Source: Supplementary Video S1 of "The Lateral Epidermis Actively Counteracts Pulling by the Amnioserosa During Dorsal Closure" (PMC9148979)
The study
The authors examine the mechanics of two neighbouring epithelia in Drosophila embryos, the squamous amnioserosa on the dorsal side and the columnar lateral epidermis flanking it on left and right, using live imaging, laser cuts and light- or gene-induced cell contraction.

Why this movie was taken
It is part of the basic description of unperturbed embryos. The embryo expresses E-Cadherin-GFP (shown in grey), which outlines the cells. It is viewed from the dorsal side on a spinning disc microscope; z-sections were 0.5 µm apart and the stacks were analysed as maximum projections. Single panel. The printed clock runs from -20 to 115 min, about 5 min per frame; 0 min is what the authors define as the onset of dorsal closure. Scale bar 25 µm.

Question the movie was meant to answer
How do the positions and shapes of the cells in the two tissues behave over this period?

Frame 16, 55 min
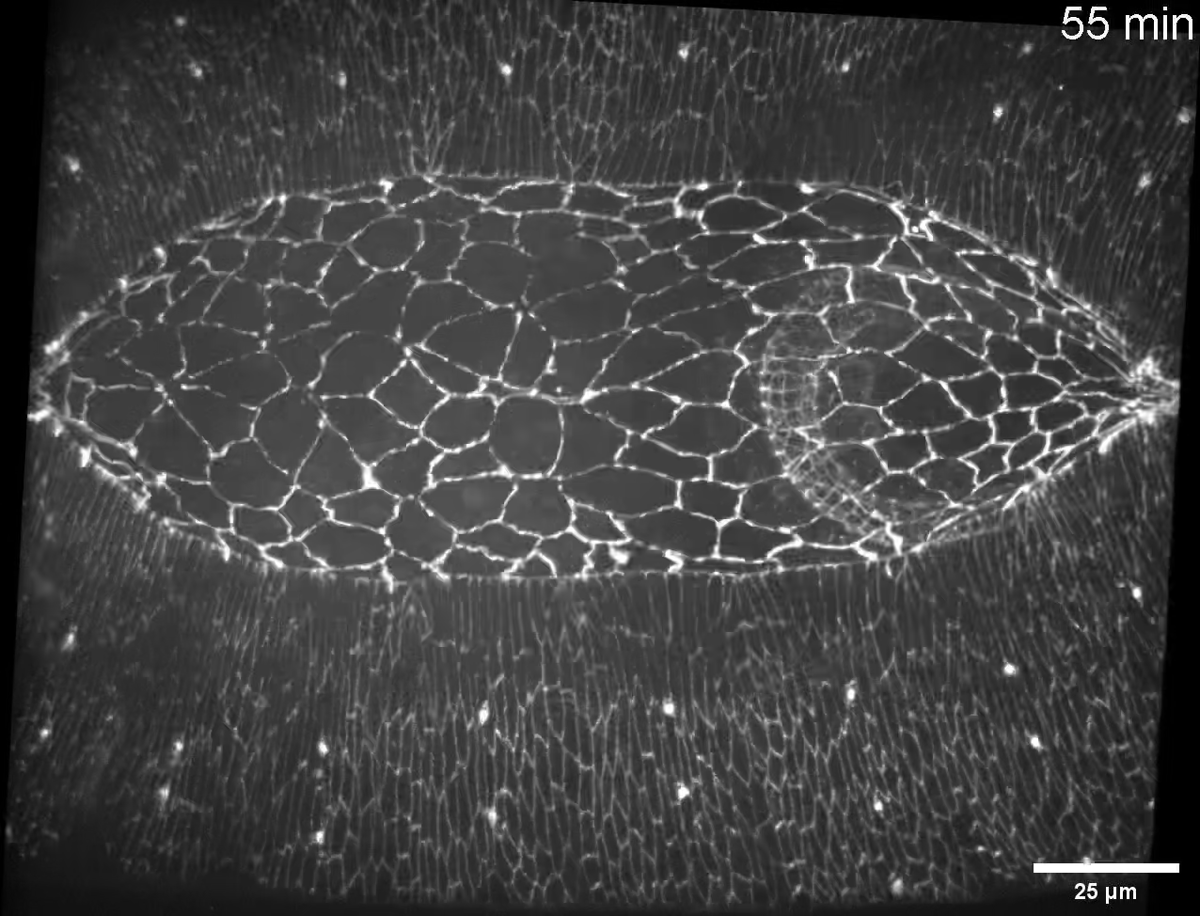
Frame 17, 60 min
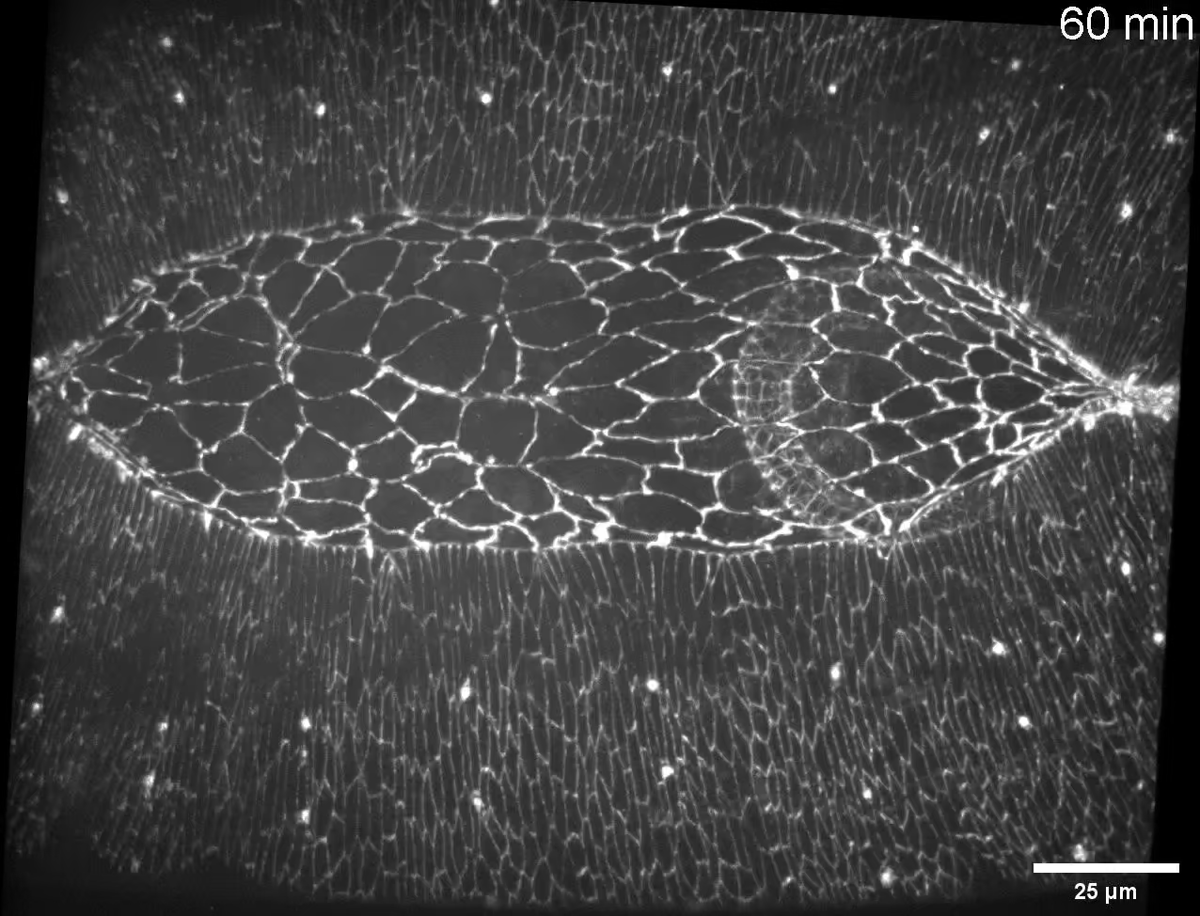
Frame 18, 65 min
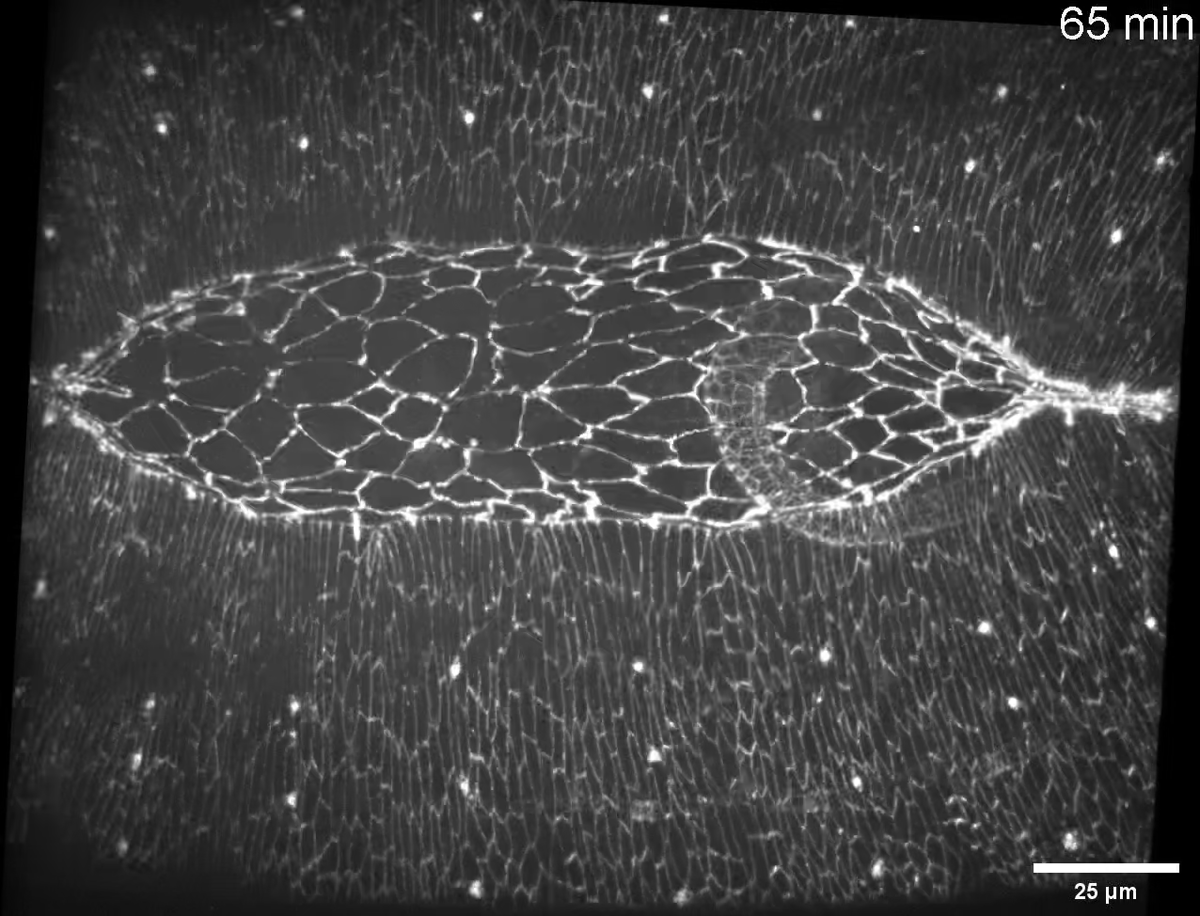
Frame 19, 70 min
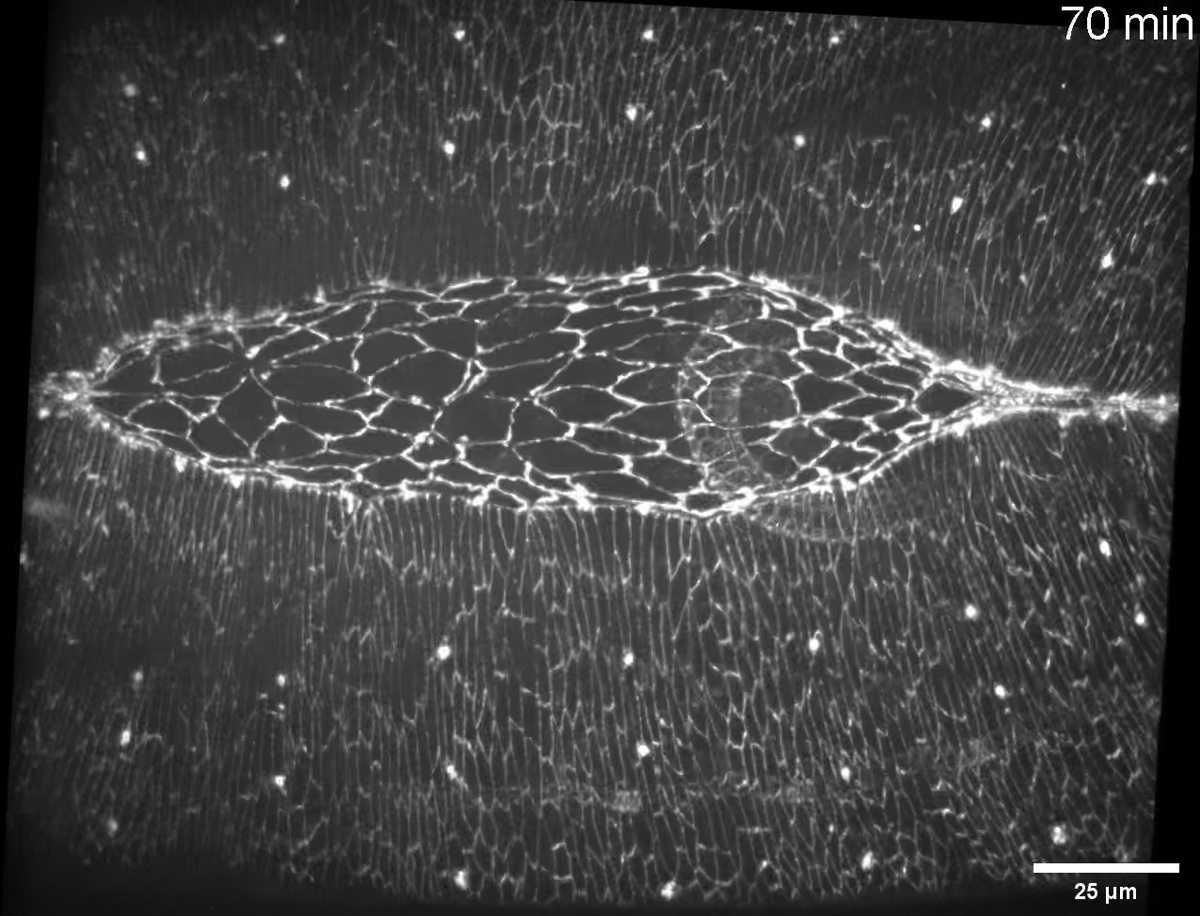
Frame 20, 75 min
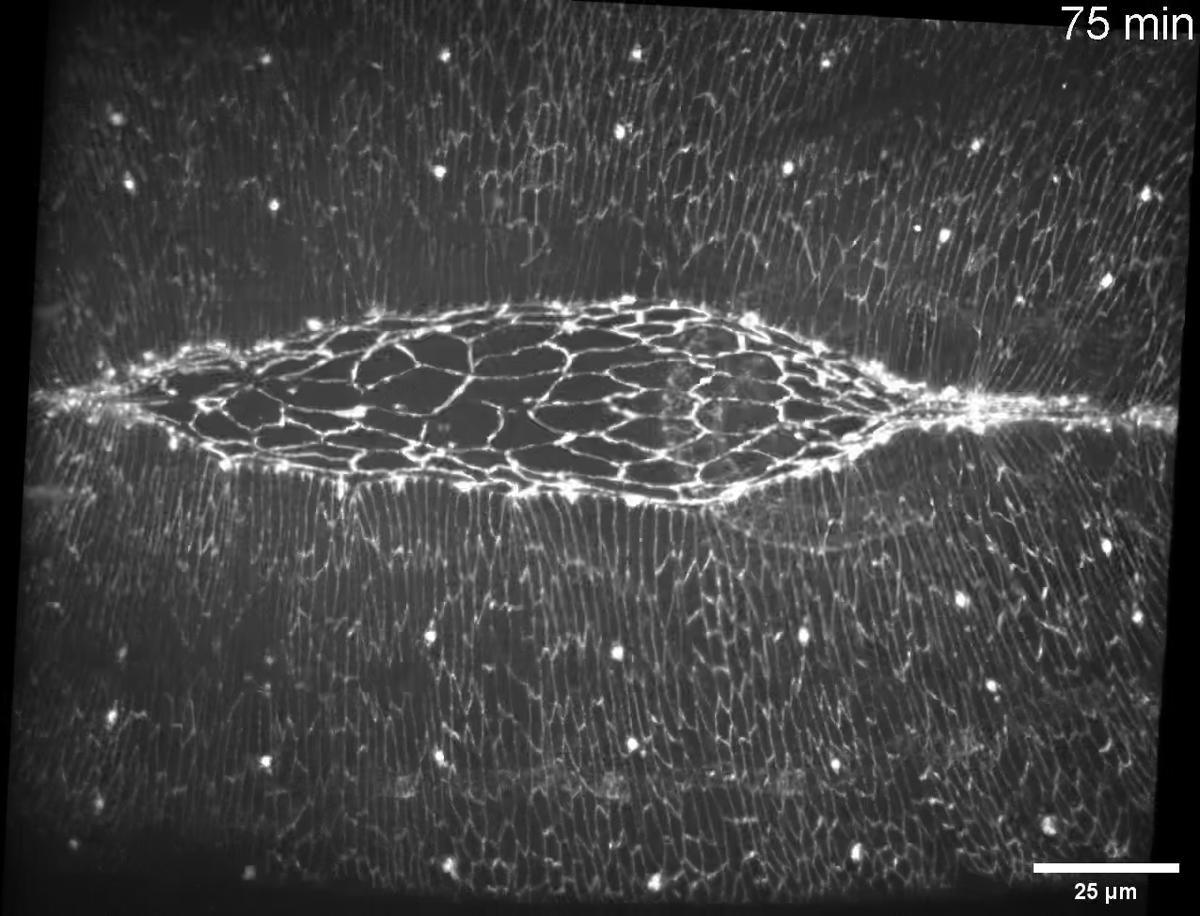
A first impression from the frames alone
Junctions across the embryo buckle while those along the body axis stay straight. Seen: from about 45-50 min, transverse junctions of marginal cells become crumpled, beaded and bright. By 70-80 min many transverse junctions are zigzag while junctions along the long axis are mostly smooth. This is a second, oriented crumpling, different from the less oriented waviness before onset. Inference: transverse junctions shorten faster than membrane and cadherin are removed, so they probably carry little line tension themselves, leaving medial apical contraction or push from the epidermis to narrow the cells. This bears directly on which tissue drives the shape change, yet shape alone cannot separate these causes.

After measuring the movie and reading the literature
Some crosswise cell borders fold near closing edge
In one fly embryo, as the back closes, about one in five crosswise borders between the covering cells, most often beside the advancing skin, fold into bends, while only about one in twenty-five borders along the body do.

First, what could not be tested: no amnioserosa junction was cut, endocytosis was not imaged, raw z-stacks are absent, and whole-tissue orientation statistics come from one embryo. Cause and tension therefore remain inference.

The amnioserosa is the sheet of large cells that shrinks while the epidermis closes over it. The first reader saw crosswise borders crumple while lengthwise ones stay straight. I compared contour with end-to-end length at matched lengths, excluding borders over the gut. At 50-65 min about 29 of 152 crosswise borders exceed a ratio of 1.1, against about 10 of 256 lengthwise ones; at 15-35 min the figures are 4% of 190 and 8% of 270, with no crosswise excess. Folding is commoner within about 15 um of the epidermis. Several extreme values were tracing errors; without values above 1.5 the bias stays, 22% of 50 against 5% of 123 at the margin and 13% of 70 against 2% of 130 inside.

Several results limit this. About four in five crosswise borders do not fold. Medians are equal at 70-75 min, the inner tissue shows nothing at 55 min, the margin nothing at 65 min with eight borders, and oblique borders are the straightest of all. "Many are zigzag by 70-80 min" is not confirmed.

Other movies show the folding but not the rule. In Video 2 one crosswise border loses a quarter of its end-to-end length at constant contour and becomes an S, a second folds briefly, and one lengthwise border stays straight. In Video 5 during closure two of three crosswise borders are folded, but so are two of two lengthwise ones.

The likeliest reading is that where end-to-end length falls fast, junction removal lags for a time. The Video 2 traces fit this but are three hand-marked junctions. Low tension in crosswise borders is untested; published cuts find recoil rising with straightness in the range most of these borders occupy. Shape cannot say which tissue drives narrowing, although the paper's tissue cuts make an epidermal push unlikely. Projection of sloping marginal cells remains possible.

The source paper, in Fig 1, Fig 5, Fig 6, Fig S3 and the text searched and read, does not analyse amnioserosa border shape; folded borders are visible, unremarked, in Fig 5B. The nearest known work, PMC6291457, already measured junction straightness during closure and showed that it depends on endocytosis. What is left as new is a directional and positional bias in one embryo: a modest new case of a known process.

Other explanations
1. Pulsed contraction of individual cells bending borders locally (about 15%). For: Video 2 tortuosity fluctuates (1.19-1.70), Video 5 longitudinal borders fold. Against: T excess appears only after 40-45 min in the main movie.
2. Projection of sloping or tucked marginal cells (about 12%). For: strongest at margin; no z data. Against: present inside too when pooled; folds resolved as flat S-shapes in Videos 2 and 5.
3. Segmentation and short-length artefact (about 8%). For: errors in the mosaic, T chords shorter (23 vs 30 px). Against: length matching, null result at 15-35 min, folds visible by eye.
4. Epidermal push (about 5%). For: strongest at margin. Against: tissue cuts show epidermis under tension (Fig 5A-C); induced epidermal contraction blocks the leading edge.

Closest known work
PMC6291457 (opened), the nearest: AS junction straightness through closure, near 0.95 in wild type (35 junctions, 2 embryos), endocytosis-dependent; Rab5DN gives ruffles because inter-vertex distance falls faster than path length; ruffled junctions recoil more slowly. Same measure and mechanism. Left as new: only the split by direction and margin distance in one wild-type embryo.
PMC10775355 (opened): recoil rises with straightness above 0.93; mean straightness peaks mid-closure then falls; peripheral cells excluded from model comparison. No split by junction direction in passages read.
PMC3208594 (opened by keyword): no matching passage.
PMC11175506 (abstract only): junction buckling in histoblasts, another tissue.

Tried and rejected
RMS deviation from a smooth arc: no separation (T 0.45-0.60, L 0.49-0.57 px at 50-65 min). First run timed out, rewritten. Gut borders create false folds and were masked by hand-set boxes. All tortuosity values above 2 in the mosaic look like segmentation errors and inflate the mean dlog at the margin (0.10-0.20), so fractions and medians are used. Cadherin per contour length not attempted because of saturation.

